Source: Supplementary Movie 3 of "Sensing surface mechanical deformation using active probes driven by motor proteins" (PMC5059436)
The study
The authors run a cell-free gliding assay on a stretchable silicone (PDMS) sheet. Microtubules, polymerised from porcine brain tubulin and stabilised with paclitaxel, are propelled by surface-bound human kinesin-1 (GFP-fused, attached through anti-GFP antibody) in the presence of ATP, under humid nitrogen. A motorised chamber stretches or compresses the sheet along one axis (x), and the authors test how this affects the microtubules, which they call active probes.

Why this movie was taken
It follows the microtubules after compression; a companion movie follows them after elongation. In the compression experiments the sheet is first stretched by 130% and then returned to its initial length; filming began just after compression ended, so the sheet is no longer being deformed. Single greyscale panel, epifluorescence; the bright filaments are rhodamine-labelled microtubules. The kinesin is not shown. Scale bar 20 µm. No clock is printed and the frame interval is not stated.

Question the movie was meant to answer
How are the gliding microtubules oriented and how do they move after the substrate has been compressed, and does their orientation change with time?

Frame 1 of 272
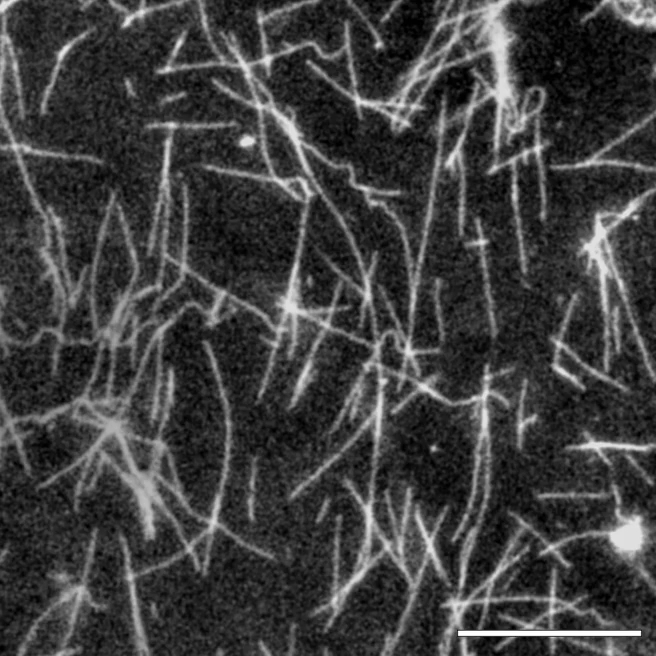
This is a cell-free transport system in which the motors are fixed and their tracks move. Kinesin-1 heads, anchored to the silicone by their tails, hydrolyse ATP and step toward each microtubule's plus end, so the filament is driven minus end first. Paclitaxel keeps the tubulin lattice from depolymerising, so position and shape should change through motor force and substrate strain rather than growth or shrinkage. A gliding microtubule's free tip fluctuates until it catches the next kinesin, and that sets its heading. The experiment asks whether compression biases those headings, and whether the bias lasts once the sheet is still.

The population is already anisotropic: many microtubules, several to about 20 µm long, lie steeply, with a minority running crosswise. If x is horizontal here, which the frame does not mark, most lie roughly perpendicular to the compression axis. Several filaments running crosswise or obliquely are kinked into short waves, as expected if a stiff polymer held at many motors buckles when its anchors are drawn together; being pushed against a stuck point could also bend them. Others converge in bright foci, probably bundles or aggregates. A single frame cannot show which are gliding, or whether the alignment came from compression alone or from steering afterwards.

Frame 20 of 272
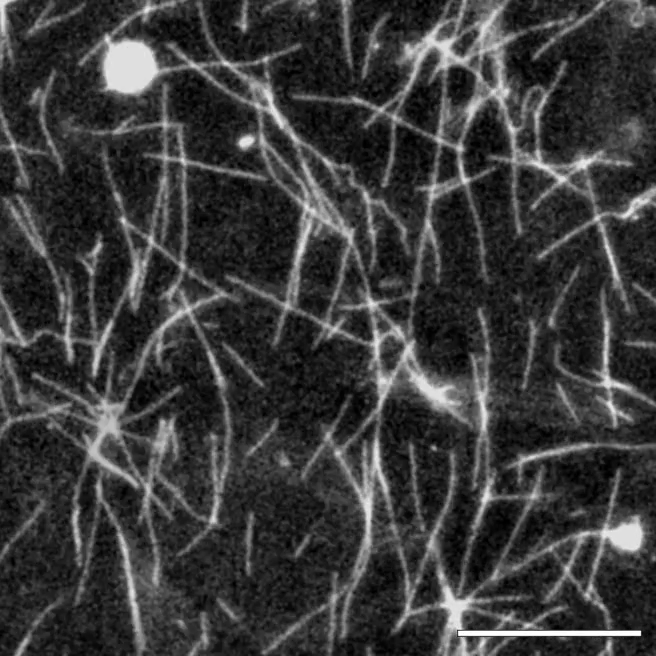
Kinesin is now visibly transporting the filaments, and the alignment proves to be an axis without a shared direction. Among the steep microtubules some advance upward and others downward, each by roughly 6 µm, so their plus ends probably point both ways: compression would orient rods but cannot sort their polarity. Crosswise microtubules also glide 5–7 µm along their length without turning steep, so I see no clear reorientation yet.

One crosswise microtubule has slid out of its kinked stretch and lies straighter, showing that this bend was elastic. Other waves, including the zigzag beside the long oblique bundle, partly persist, probably where filaments are pinned or follow the same motors. An arched bundle near the centre has lost its link to its steep neighbours, leaving a frayed, hazy end that has probably lifted off the motors.

Two foci now look more star-like, perhaps sites where filaments stick or cross. A filament lengthens out of the bright aggregate, more likely sliding free than growing.

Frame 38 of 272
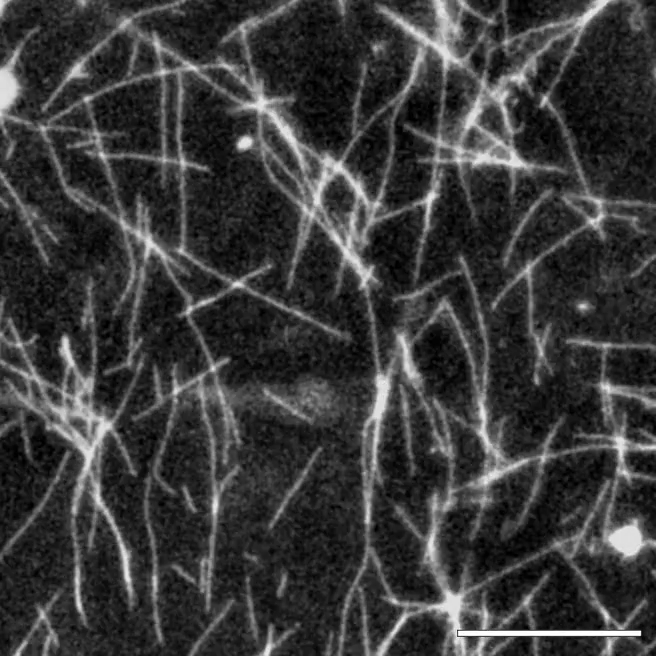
Kinesin keeps driving filaments about 5–6 µm through the interval, and the steep axis survives because most microtubules follow their own tracks. Long steep filaments right of centre advance upward, while a short neighbour slides down past others moving up, which further supports mixed polarity. A crosswise filament on the left also glides about 6 µm without turning. One short crosswise filament tilts gradually as it advances, from about 10° to about 25°, probably as its leading tip catches off-axis motors. A single turn does not show population-wide reorientation.

The zigzag by the oblique bundle has mostly smoothed into an arch, so its persistence was probably temporary pinning. The frayed central bundle becomes compact and steeper, consistent with its loose end re-engaging motors.

The left-hand star loses its radial form as filaments gather into a sheaf, so it was a temporary crossing or sticking site; the lower-right star stays put, probably anchored. One bright aggregate travels roughly 14 µm, at first covering about four gliding steps in the time filaments make one. Motor-driven filaments could not tow it that fast, so it is drifting in solution, while the other aggregate is stuck.

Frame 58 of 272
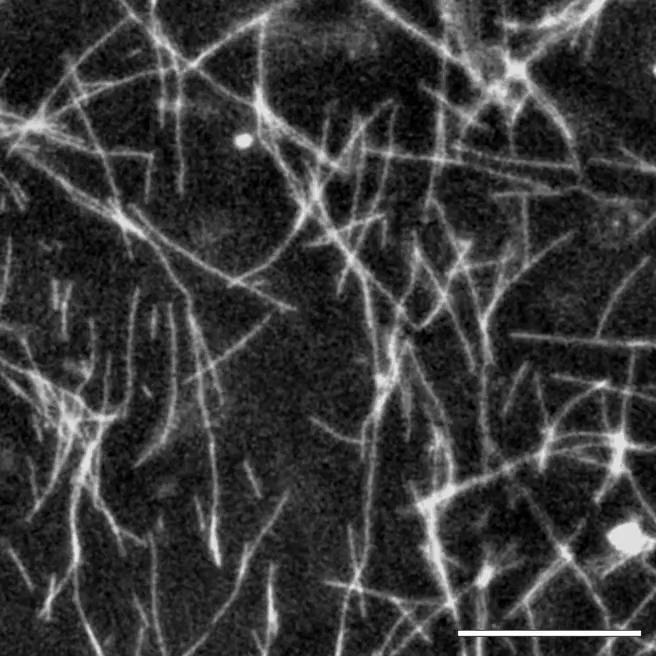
Kinesin again carries most filaments about 6 µm along their own axes, so the steep bias persists without a clear population-wide turn. Near the right edge a crosswise microtubule advances left and stays crosswise. In the upper right two others slide past each other in opposite directions, so polarity is mixed in the crosswise minority too.

Local steering does occur. The filament that appeared to be tilting earlier now arches, its front curving steeply into the oblique bundle. Its rear follows the old path, as expected when motors redirect only the leading tip. Contact with the bundle may help guide it.

Junctions keep forming and dissolving. The oblique bundle crowds into a bright node that then thins, while filaments gather into new foci at the upper left and upper right. The lower-right star has largely dispersed, so I was wrong to call it probably anchored; these foci are more likely traffic crossings or temporary sticking sites than fixed organising centres.

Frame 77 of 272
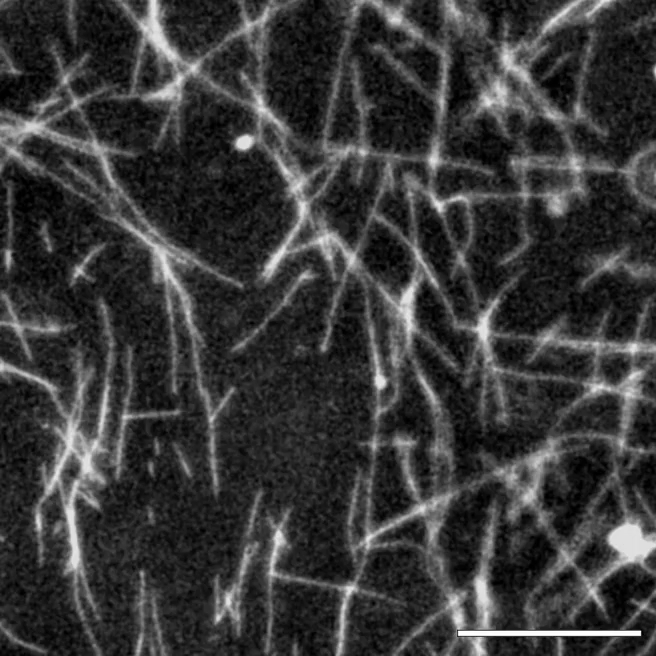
Kinesin keeps the crosswise minority on its own tracks. Near the right edge, the long crosswise microtubule glides about 6 µm further left, and its tip crosses a steep bundle and emerges beyond it without turning. The next filament below follows suit, while another at the left advances rightward, so meeting steep neighbours does not by itself realign a filament. This weakens my suggestion that bundles guide tips; motors near the free tip probably matter more.

A turn toward the steep axis does occur right of centre. A crosswise filament glides rightward, its front joins the lower end of a rising steep filament, and its rear is then drawn nearly 5 µm toward the corner, so it probably follows its front up the steep track. Just above it, another crosswise filament glides left by about 5 µm until its front meets a steep one and starts to bend downward. One turn of this kind hardly alters the population, whose preferred axis stays within about 5° of its starting direction.

The oblique bundle slides several micrometres past its former node, which thins, and the star nearby loosens. The lower-right aggregate and a small central speck stay put as filaments move around them, probably stuck to the surface.

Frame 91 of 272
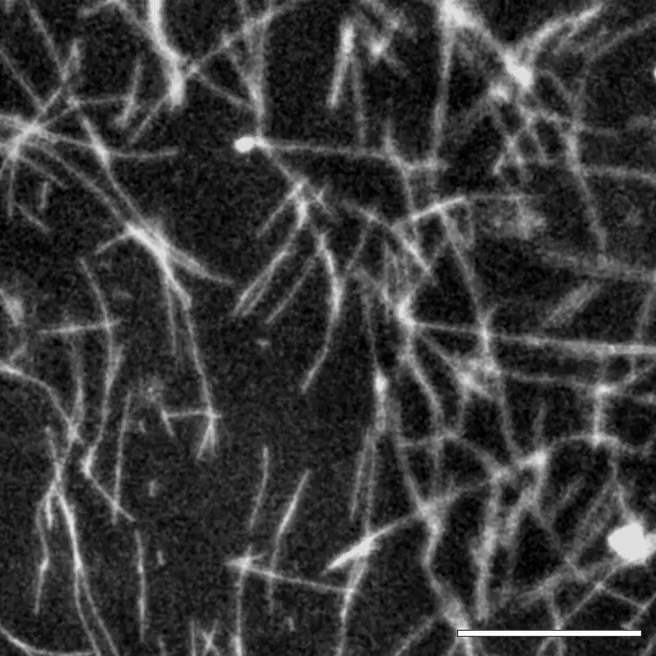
Kinesin keeps both orientation classes moving, and crosswise microtubules still cross steep ones without being swung into line. Right of centre, a crosswise tip passes the bright crossing and advances about 5 µm left to the next steep bundle. The large oblique bundle also pushes its tip beyond the steep filament it had met, and two short crosswise filaments on the left glide rightward. This probably reflects how easily one filament steps over another when many motors drive its rear.

Higher up, a long crosswise microtubule slides several micrometres left until its end reaches the stationary speck. Whether it pins there or merely touches is unclear.

The crosswise filament whose front had begun to bend against a steep one now extends down and left past it while its rear shortens. The encounter deflected it without stopping it or swinging it onto the steep track.

Steep filaments still glide both up and down, so the axial bias persists. The upper-right focus compacts while others loosen, so crowding remains local and changeable.

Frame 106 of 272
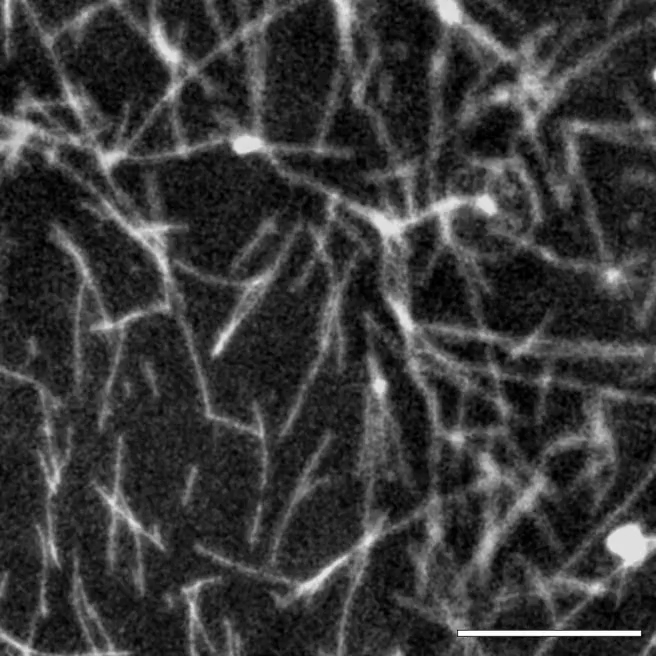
Kinesin still carries the crosswise minority without a shared turn. On the left, two short crosswise microtubules glide about 5–6 µm rightward. One tilts modestly up and the other down, so their small, opposite heading changes do not add to the steep bias. Steep filaments near the centre slide down by a similar distance, and two pack into a single bright tip.

Crossing is less free in the crowded centre. The long crosswise bundle still ends at the steep node and no tip emerges beyond it, while the node brightens and lengthens steeply. Its tips may be stalling or turning into the steep sheaf, which qualifies my claim that crossings do not redirect filaments. Above, a hazy patch becomes a compact bulb and moves about 3 µm toward a brightening Y-junction, probably loose filaments recaptured by motors and drawn in.

The crosswise filament touching the stationary speck keeps drawing its rear toward it, so it was not simply pinned; its front probably slips past or folds there. The upper-right focus loosens again.

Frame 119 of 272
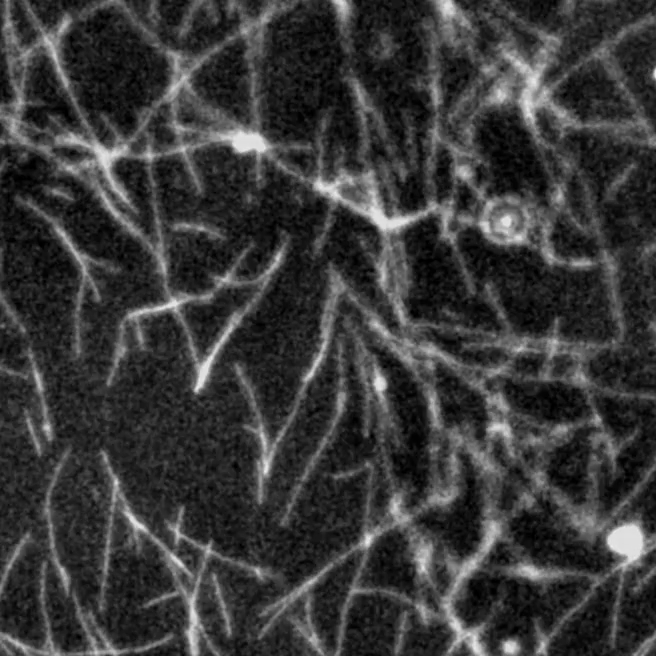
Kinesin continues to carry filaments about 4–6 µm, and the crowded centre is clearing. The node brightens no further. It thins as oblique strands lengthen up and left past it at gliding speed, probably filaments from the crosswise bundle on a deflected path. The node therefore delayed or bent them rather than trapping them.

Further left, the steep filament that seemed to have a crosswise foot was two microtubules: the steep one withdraws upward while the short one glides right. Nearby, a rising steep filament now meets a rightward-gliding crosswise one at a sharp corner; its front may be turning, or the two ends may simply overlap. The steep axis still shows no collective change.

I was wrong that the bulb was being drawn into the Y-junction: it moves about 4 µm up and away, dimming. Beside it, a shrinking ring around a bright spot is probably a floating aggregate nearing focus, not microtubules coiling into a loop.

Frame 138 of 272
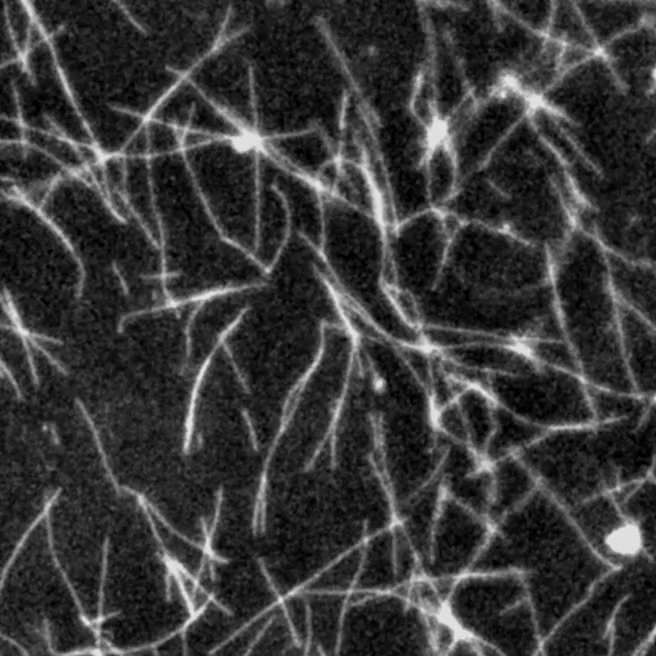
Kinesin now leads filaments through turns in both directions, yet the population is no longer as steep as it began. Its preferred axis has tilted counterclockwise by about 20° since filming started, and filaments on the oblique slant of the central strands have become much more common, at the expense of steep ones. At the sharp corner left of centre, the steep leg shortens almost to nothing as the crosswise part lengthens rightward. This supports my suggestion of a turning front, with the rear following the same corner. Just beyond it, another filament's crosswise stretch feeds into a steep, hooked, rising front, the opposite turn. Motors catching each free tip would explain both without any remaining strain.

Elsewhere, steep filaments near the centre slide down while deflected strands keep advancing up and left past the old node, adding to the oblique group. The bulb that left the Y-junction keeps moving at about gliding speed and becomes a compact focus with looped filaments, so it is probably an aggregate carried along by microtubules and tangling with them.

The ring tightens, widens again and vanishes, leaving the strand beneath intact, which supports a floating aggregate. Sharper focus at the right makes filaments there look more distinct.

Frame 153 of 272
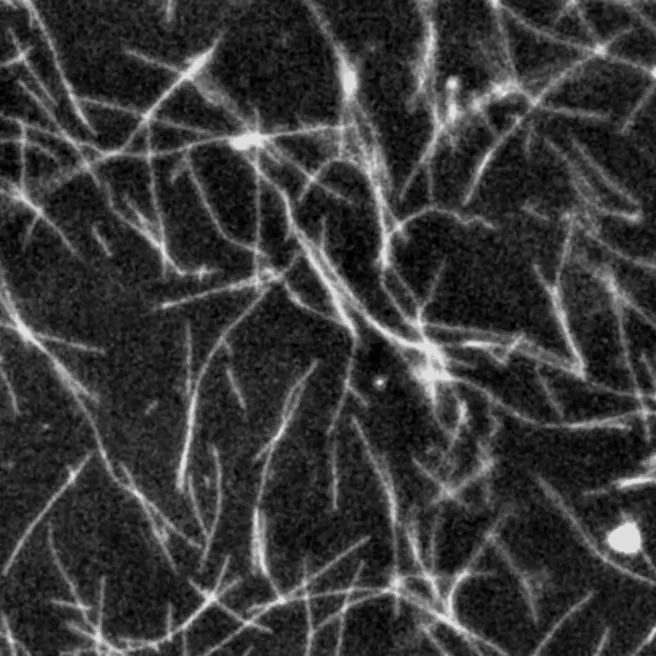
Kinesin draws a crosswise microtubule along a fixed, bent path in a sheet that is no longer deforming. Right of centre, the rear of the arched filament moves about 5 µm toward the steep sheaf while its small kinks stay almost in place. The motors it passes over probably hold the path, so short waves need not be leftover compression buckles. Its front is lost in the sheaf, which brightens lower down; the front may have turned steep, or sheaf filaments may simply be gliding down. The branch beneath the arch was a separate steep microtubule, which slides down free of it and reaches the node below.

Other steep filaments left of centre also descend about 5 µm, while crosswise ones nearby glide right, so both classes persist. The counterclockwise tilt of the preferred axis remains, now a little over 20°, and fewer than half of the filaments still lie close to the original steep direction.

Traffic sites turn over: the upper-right focus frays into strands as another condenses on a nearby steep bundle. The central node brightens again, perhaps as filaments arrive from the dispersing crosswise focus beside it, so it is more than an open passage.

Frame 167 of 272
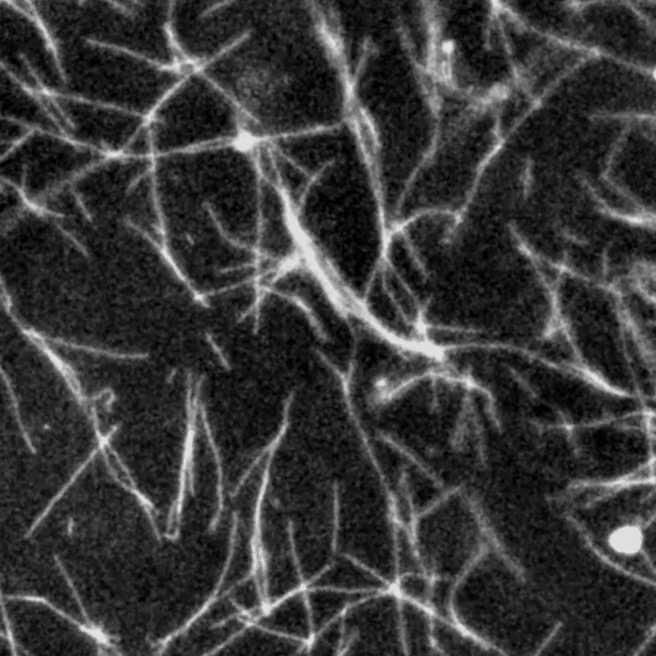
Kinesin is feeding filaments from several directions into the central oblique bundle, which becomes thicker and brighter. Two of its strands close into one path, while the crosswise bundle on its left glides about 5 µm rightward until it meets it. Paclitaxel-stabilised filaments should not be growing, so the extra signal probably means closer packing and new arrivals.

The arched microtubule's rear follows the old waves until its wavy end is gone, supporting motor-held bends. A tip emerges on the far side of the steep sheaf, down and left, advancing by a similar distance. It is probably the same filament crossing, so my suggestion that its front turned steep now looks less likely.

Near the long left-hand oblique bundle, a filament's advancing end curls into a small hook, perhaps stuck while motors push from behind; bends can evidently still form long after compression.

The central node sheds its lower strands as an arch. Steep filaments still glide down and crosswise ones right, but the population keeps its counterclockwise tilt of roughly 25° and is less strongly aligned than at the start.

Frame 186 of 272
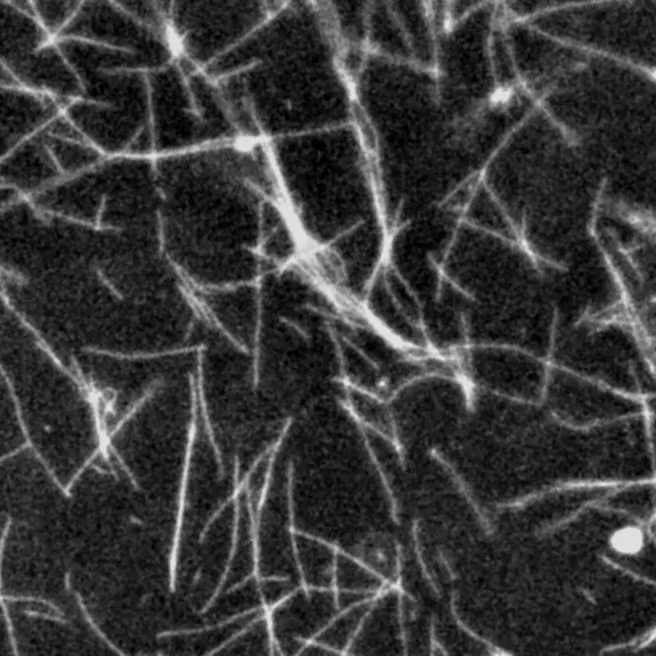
Kinesin is now pulling the crowded centre apart again, so the dense packing of the oblique bundle was temporary. Its middle splays into separate, bowed strands and its lower end thins. A tip emerges on the far side from the crosswise bundle that had run into it, most likely one of those filaments crossing through.

Beside the lower node, steep filaments with hazy, splayed tails draw together into a compact stub while a tip rises above the crosswise strand. This is what I would expect if motors pull the filaments upward and recapture their loose rears. Just to the right, another steep filament slides down across the same strand, so opposite polarities still share the steep axis.

Steep filaments left of centre descend about 6 µm, and the crosswise one beside them glides right by a similar distance without turning. The small hook persists as neighbours pass, so something holds that bend locally. Alignment is now the weakest yet, about half of what it was at the start, with steep, oblique and crosswise filaments all common. Individual turns and the exchange of filaments across the field could both have diluted the steep bias.

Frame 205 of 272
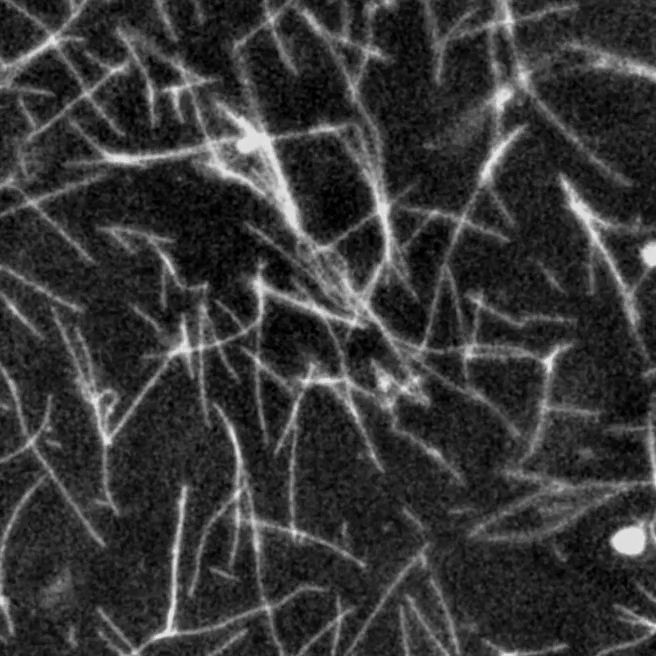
Kinesin now disperses most of the lower half of the central oblique bundle along separate tracks. From its lower node one filament keeps rising while an oblique one slides down and right, so my picture of filaments pulled upward together was only partly right.

Near the right edge, two crosswise neighbours diverge. One glides left without turning, while the other bends sharply downward and its crosswise rear shortens. Probably its front took a steep heading, though overlap with the descending filament there could mimic a corner. Such different outcomes side by side suggest chance capture of free tips by motors rather than a shared realigning cue.

Beside the small central speck, the smooth arch gives way to a kinked cluster, perhaps filaments buckling against an obstacle. Bends thus still arise in a sheet at rest.

The right-hand aggregate shifts erratically, ring-like then compact, so it is probably floating. Steep filaments still descend about 6 µm and the hook persists. The population axis neither tilts further nor swings back over this interval, so the original steep direction is not being restored.

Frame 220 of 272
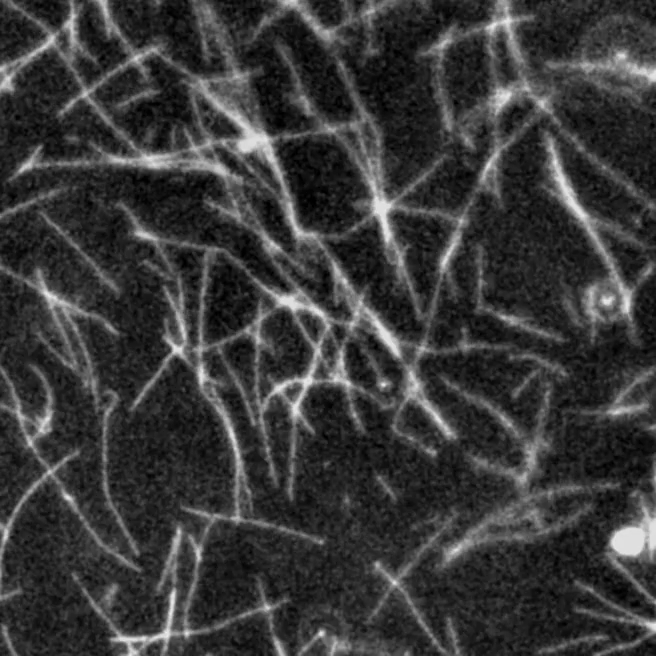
Kinesin is now unloading the upper central bundle in two directions. One group's hazy rear is drawn leftward out of the steep bundle while the crosswise bundle's front advances roughly 5 µm beyond its old end. These filaments probably leave the steep axis for a crosswise one, the reverse of the alignment seen at the start. Another group emerges obliquely up and left past the bright node, and the steep part left behind thins.

Beside the small central speck, the kinked cluster disperses while an oblique bundle slides straight past it down and right, so any buckling there was brief and elastic. To its upper left, a rightward-gliding crosswise filament meets one coming the other way, probably making a bent line from two microtubules.

The hook at the left now looks less like a pinned end: its loop opens while the filament below descends about 5 µm, so a trailing end is probably being drawn round a bend. Oblique filaments following the slant of the central bundle are now about as common as steep ones; the tilted axis of the population holds, at nearly 30° from its starting direction.

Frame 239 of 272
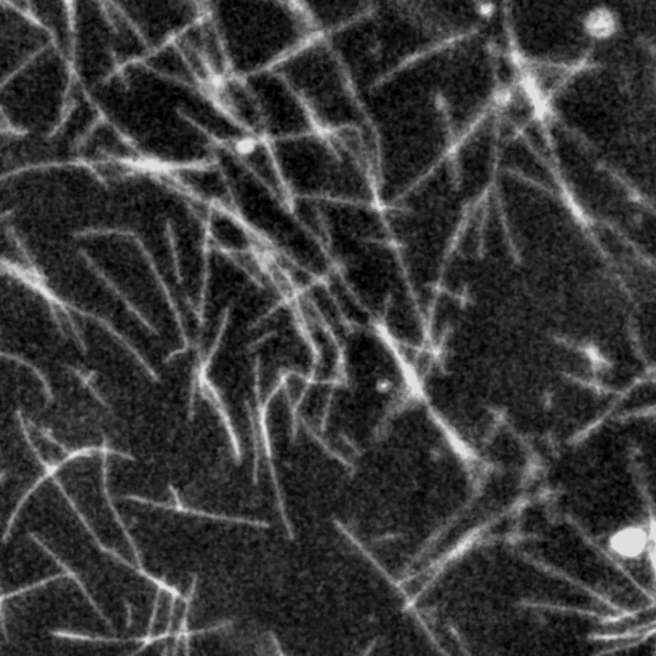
Kinesin now draws the central oblique bundle apart along its own axis. The lower part slides down and right, so its compact rear separates from the strands above, while a fan of filaments glides the other way, up and left, until it meets the crosswise bundle. Opposed polarity within one bundle would explain this.

The star right of centre dims as its members leave. One crosswise filament crosses leftward without turning while another below glides right, supporting a traffic crossing rather than an organiser. The bright node farther up thins to a round spot that stays put. It is the stationary speck that has been there since the first frame, so filaments had been crowding over an aggregate stuck to the surface.

At the lower left, a rising filament's front arches over by about 60–90° into a crosswise heading, its rear following the old path: a clear turn away from the steep axis. The hook has gone, so it was no lasting pin. The right-hand aggregate has left its place, as expected if it was floating. Oblique filaments now outnumber steep ones, and the population axis lies about 35° counterclockwise of where it began.

